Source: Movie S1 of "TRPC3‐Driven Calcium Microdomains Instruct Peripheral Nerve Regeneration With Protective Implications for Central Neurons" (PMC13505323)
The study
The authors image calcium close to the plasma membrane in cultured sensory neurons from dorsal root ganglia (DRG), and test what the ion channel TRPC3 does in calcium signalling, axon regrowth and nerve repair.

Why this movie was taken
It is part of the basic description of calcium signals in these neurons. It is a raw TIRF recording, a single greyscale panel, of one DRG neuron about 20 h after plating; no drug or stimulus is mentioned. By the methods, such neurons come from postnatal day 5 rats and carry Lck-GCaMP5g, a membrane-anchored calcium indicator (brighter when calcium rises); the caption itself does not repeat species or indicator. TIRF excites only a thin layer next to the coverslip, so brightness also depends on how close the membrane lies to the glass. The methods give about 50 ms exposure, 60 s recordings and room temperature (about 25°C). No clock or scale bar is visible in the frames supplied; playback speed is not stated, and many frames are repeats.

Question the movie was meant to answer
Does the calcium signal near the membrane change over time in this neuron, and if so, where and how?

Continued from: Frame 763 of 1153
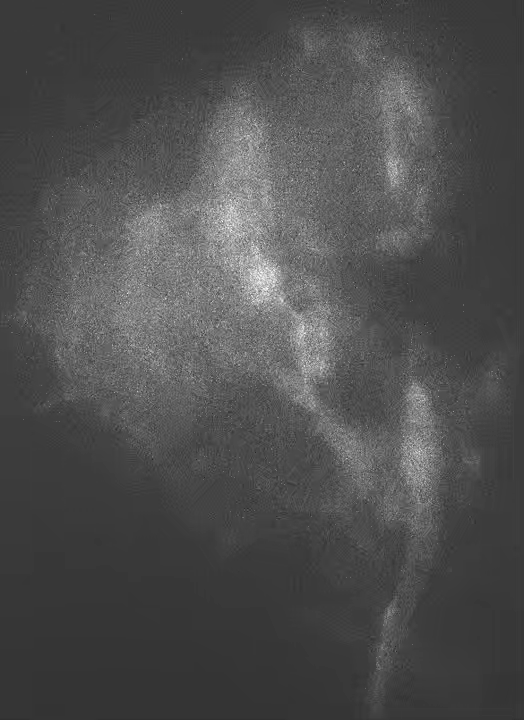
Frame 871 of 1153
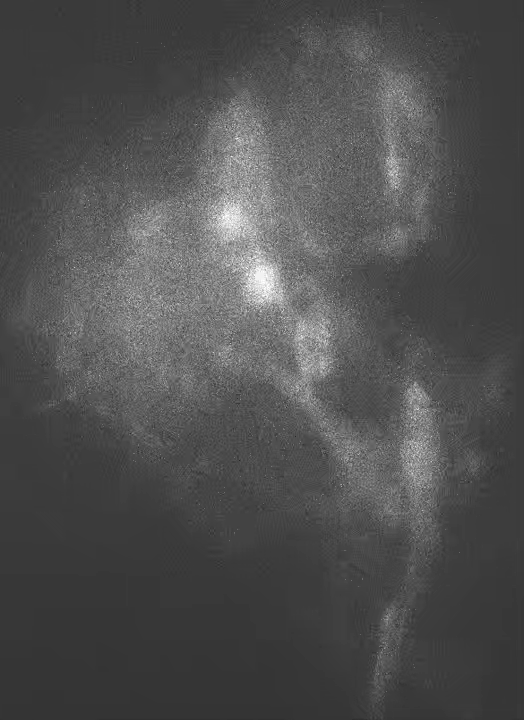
The neuron clears its lower central-band source, then fires it again and reawakens the mid-band one. The lower patch is soft by about frame 775 and stays so to 805, then brightens between frames 811 and 819. The mid-band site, with only weak rises since about frame 614, becomes a compact spot by frame 835, peaks near frame 850 and has eased by frame 871. The lower spot dips while the mid-band one rises, partly recovers, dips again, and is back near its frame 823 level at frame 871.

Both sites return after long or short rests, so the sources probably persist and recover, as channels leaving inactivation or stores refilling would allow. Their opposite changes near frame 837 suggest competition, but their overlap shows that one need not switch the other off. The strand toward the slender process is bright from about frame 765 to 830, when the lower source is mostly off, which argues strongly against simple spread from that source.

The neighbouring lobe's lower margin fires from about frame 795 to 835. The outer fan of the slender process flares near frame 768 and brightens again from about frame 845, and stays lit. The thick neurite shows no matching surge, so signalling remains local.

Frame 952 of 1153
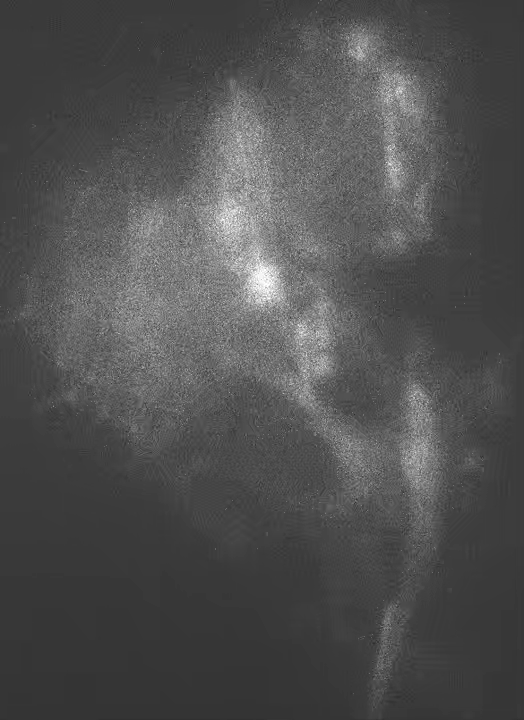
The neuron switches its mid-band calcium source off and on again while the lower source stays active. The mid-band spot is lost in its contact patch by about frame 887, then rebuilds stepwise through frames 898 to 935, peaks near 938 and softens by 952. Its fall is quicker than its return, as if supply stopped abruptly and channels were then recruited gradually, or a store refilled before releasing again. The lower spot stays bright with small dips, so close neighbours are controlled locally; a focus shift or a shared electrical event would be expected to affect both.

Two other parts of the neuron fire as the mid-band site rests. A patch in the lower cell body, near the base of the slender process, peaks near frame 886 and fades over the next 20 frames, and the outer fan of the slender process reaches its strongest level near frame 903 before falling by about frame 915. The thick neurite beside the fan does not surge with it.

A spot also grows at the top of the neighbouring lobe's margin from about frame 900 and is strongest near frame 950, when an adjacent patch brightens too. That extends the lobe's current activity beyond its lower margin, although closer membrane contact could contribute. The channels behind these events are still unidentified.

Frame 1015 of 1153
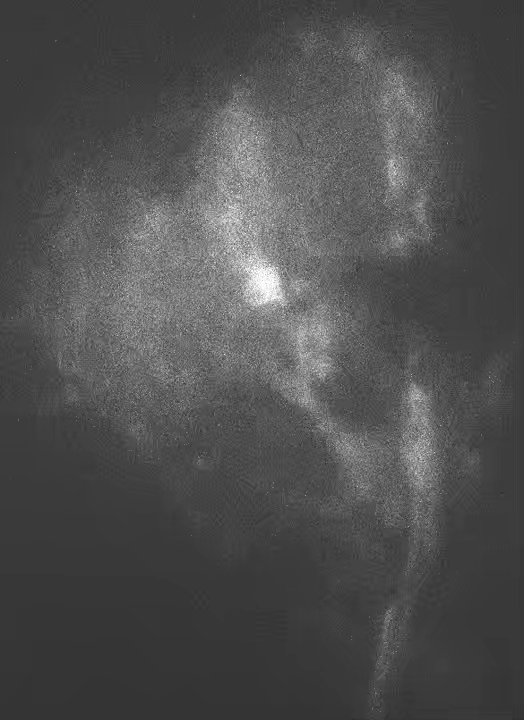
The neuron lets its mid-band source run down, briefly loses much of its lower one, then restarts only the lower one. The mid-band spot declines from about frame 940 and has merged into its contact patch by about frame 965. The lower spot holds until about frame 955, drops sharply by 963, stays soft at 973, then rebounds between about frames 975 and 987 and holds at or near its strongest level from 994 to 1015. Because the mid-band decline started well before the lower drop, the two need no common cause, and the one-sided recovery again points to local control, probably a cluster of channels reopening or a store releasing again.

The spot at the top of the neighbouring lobe's margin holds through frame 973, then is largely gone by 983. It stayed bright during the lower dip, which argues against a focus change, and its own fall fits calcium clearance, although lost membrane contact remains possible. As the lower spot rebounds, the widened end of the slender process flares near frame 986 and the lobe's lower margin brightens near frame 989. The faint process beyond the thick neurite lights briefly near frame 975, while the thick neurite shows no matching surge.

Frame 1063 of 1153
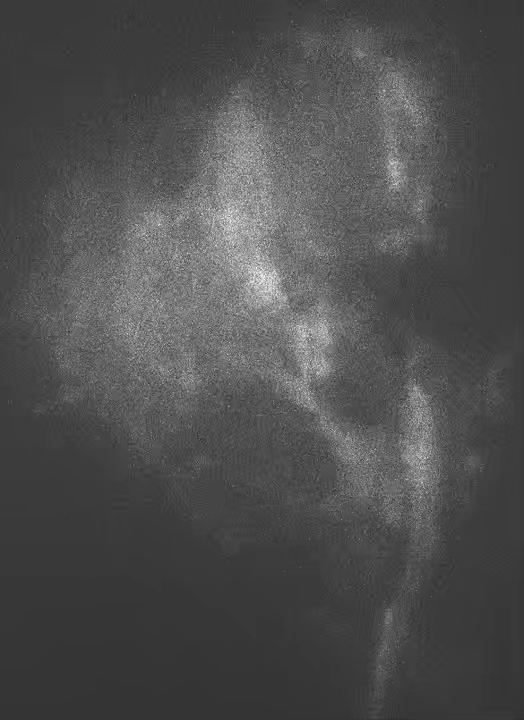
The neuron is gradually clearing the lower central-band source, and no other strong source takes over. The spot holds through about frame 1027, dims from 1031 and keeps softening through 1063, when it is close to its usual contact patch but still somewhat brighter than the band around it. This decline takes several times as long as the abrupt one near frame 755. It would fit a cluster losing active channels a few at a time, or a store running low, so that pumps and buffers gain on supply; it is too slow to match that earlier fall, so indicator unbinding alone does not set its pace.

The mid-band site stays quiet, so the lower source's fall does not by itself restart its neighbour, which again argues against a simple handover. The outer fan of the slender process flares near frame 1025 and rises again, more weakly, by frame 1063. Around frames 1045 to 1050 the shaft of the slender process, the strand beside the lower source and a small spot at the cell body's lower margin all brighten briefly within a few frames of each other, perhaps by chance, perhaps through some shared trigger. The thick neurite keeps its signal, making a focus change unlikely.

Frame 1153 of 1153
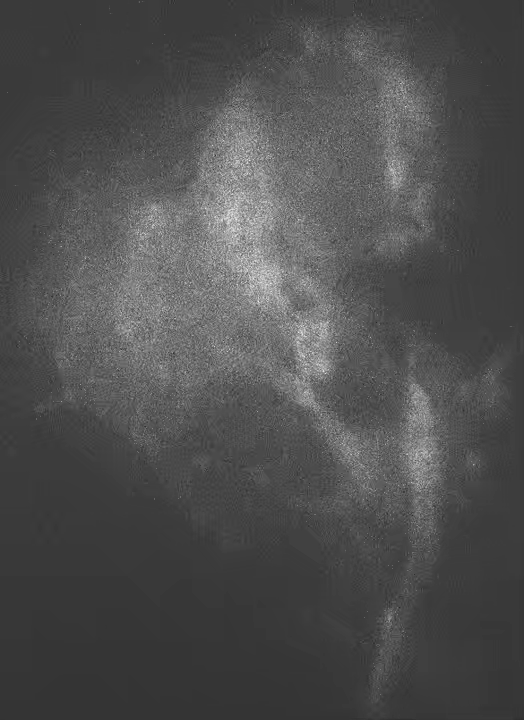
The neuron ends the recording with its main central-band source cleared, while brief local rises continue elsewhere. The lower spot has softened into its contact patch by about frame 1073 and does not clearly refire, and the mid-band site stays quiet. Pumps and buffers have probably caught up as the channels closed or a store ran low.

The largest remaining event is in the slender process, whose shaft flares just short of its widened end near frame 1097 and fades by about 1110 on an unchanged course, favouring brief calcium entry or release. The outer fan of the same process follows near frame 1122, some 25 frames later, as a separate event. The fine process at the cell body's lower outer margin brightens faintly around frame 1076, as it did more strongly near frame 141, the upper outer part of the neighbouring lobe rises near frame 1091, and a patch in the lower cell body lights around frames 1122 to 1142. By frames 1138 to 1153, a thin rim appears around a small gap beside the lower patch; membrane movement explains this as well as calcium does.

Over the movie, near-membrane signals change repeatedly at separate, often recurrent sites without a visible cell-wide rise. This fits local channel or store activity, but does not identify TRPC3.

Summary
This neuron holds resting calcium low, and small patches of its membrane repeatedly admit or release calcium until pumps, buffers and diffusion clear it. Times are frame numbers, because the movie has no clock.

Early rises were brief, as in the slender process near frame 31 and two segments of the thick neurite before frame 45. The lower end of the cell body's central band then became the main source: it fired in bursts around frames 111 to 137, 155 and 173 to 183, again around 377 and 411 to 490, ran from about 560 to 763, and fired from about 811, with dips, until it faded by about 1073. A mid-band source ran from about 463 to 595, then returned around 835 to 880 and 903 to 955. The thick neurite had its own strong events, in its upper part around frames 325 to 385 and its far part near 397. The slender process brightened repeatedly, in its shaft or widened end (for example 265 to 295, 731 and 1097) and in the fan beyond it (near 519, 903 and 1025). Other fine processes, the cell body's outer margin and the neighbouring lobe's margin joined intermittently. By frame 1153 both band sources were quiet, while their contact patches remained. Clustered channels or nearby stores are probable sources; neither is identified. In other cultured rat DRG cell bodies, spontaneous sparks just under the membrane arise where ryanodine and IP3 receptors are about four to five times denser than elsewhere (PMC10778190), so fixed, recurrent sites like these have a plausible store-based precedent.

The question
Yes, the near-membrane signal changes over time, as local, recurrent and largely asynchronous rises, with no visible cell-wide event. Frames 1, 517 and 1153 show it best: the mid-band patch is dim, intensely bright, then dim again while its surroundings change little. Frames 585 to 604 show neighbouring sources changing oppositely, which argues against focus drift.

The movie answers whether and where clearly for the two band sources, and fairly well for the slender process and thick neurite, which rise and fall on an unchanged course. It is less clear for thin branches and marginal patches, where membrane movement could contribute. It answers how only partly: onset, plateau and decline are visible, but the calcium's source is not, and TRPC3's role is untested here.

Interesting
1. The band sources stay bright for long runs (frames 560 to 763, roughly 10 s if the movie spans the stated 60 s), yet can end abruptly (near 755, in about half a second) or slowly (1031 to 1070). This could mean sustained channel activity or repeated store release rather than single openings. I am fairly sure of the persistence, but unsure of the cause. Removing external calcium, depleting stores, or blocking or knocking down TRPC3 would separate these.

2. The two neighbours are not consistently coupled: across the movie their signals show almost no correlation (about zero), although they change oppositely near 465, 590 and 837. A streak between them lit just before the lower site rose near 555, so calcium from one may sometimes sensitise the other, through calcium feedback or a shared store, but an earlier flare of the same streak triggered nothing. The evidence is weak. Cross-correlation over many cells, with voltage imaging or local calcium uncaging, could test it.

3. The strongest sources sit in stable contact patches. Adhesion sites might concentrate channels or stores, or TIRF may simply favour detection there. I am moderately sure of the location and unsure of its meaning. Imaging a membrane reference dye and adhesion markers alongside calcium, and varying the substrate, would help.

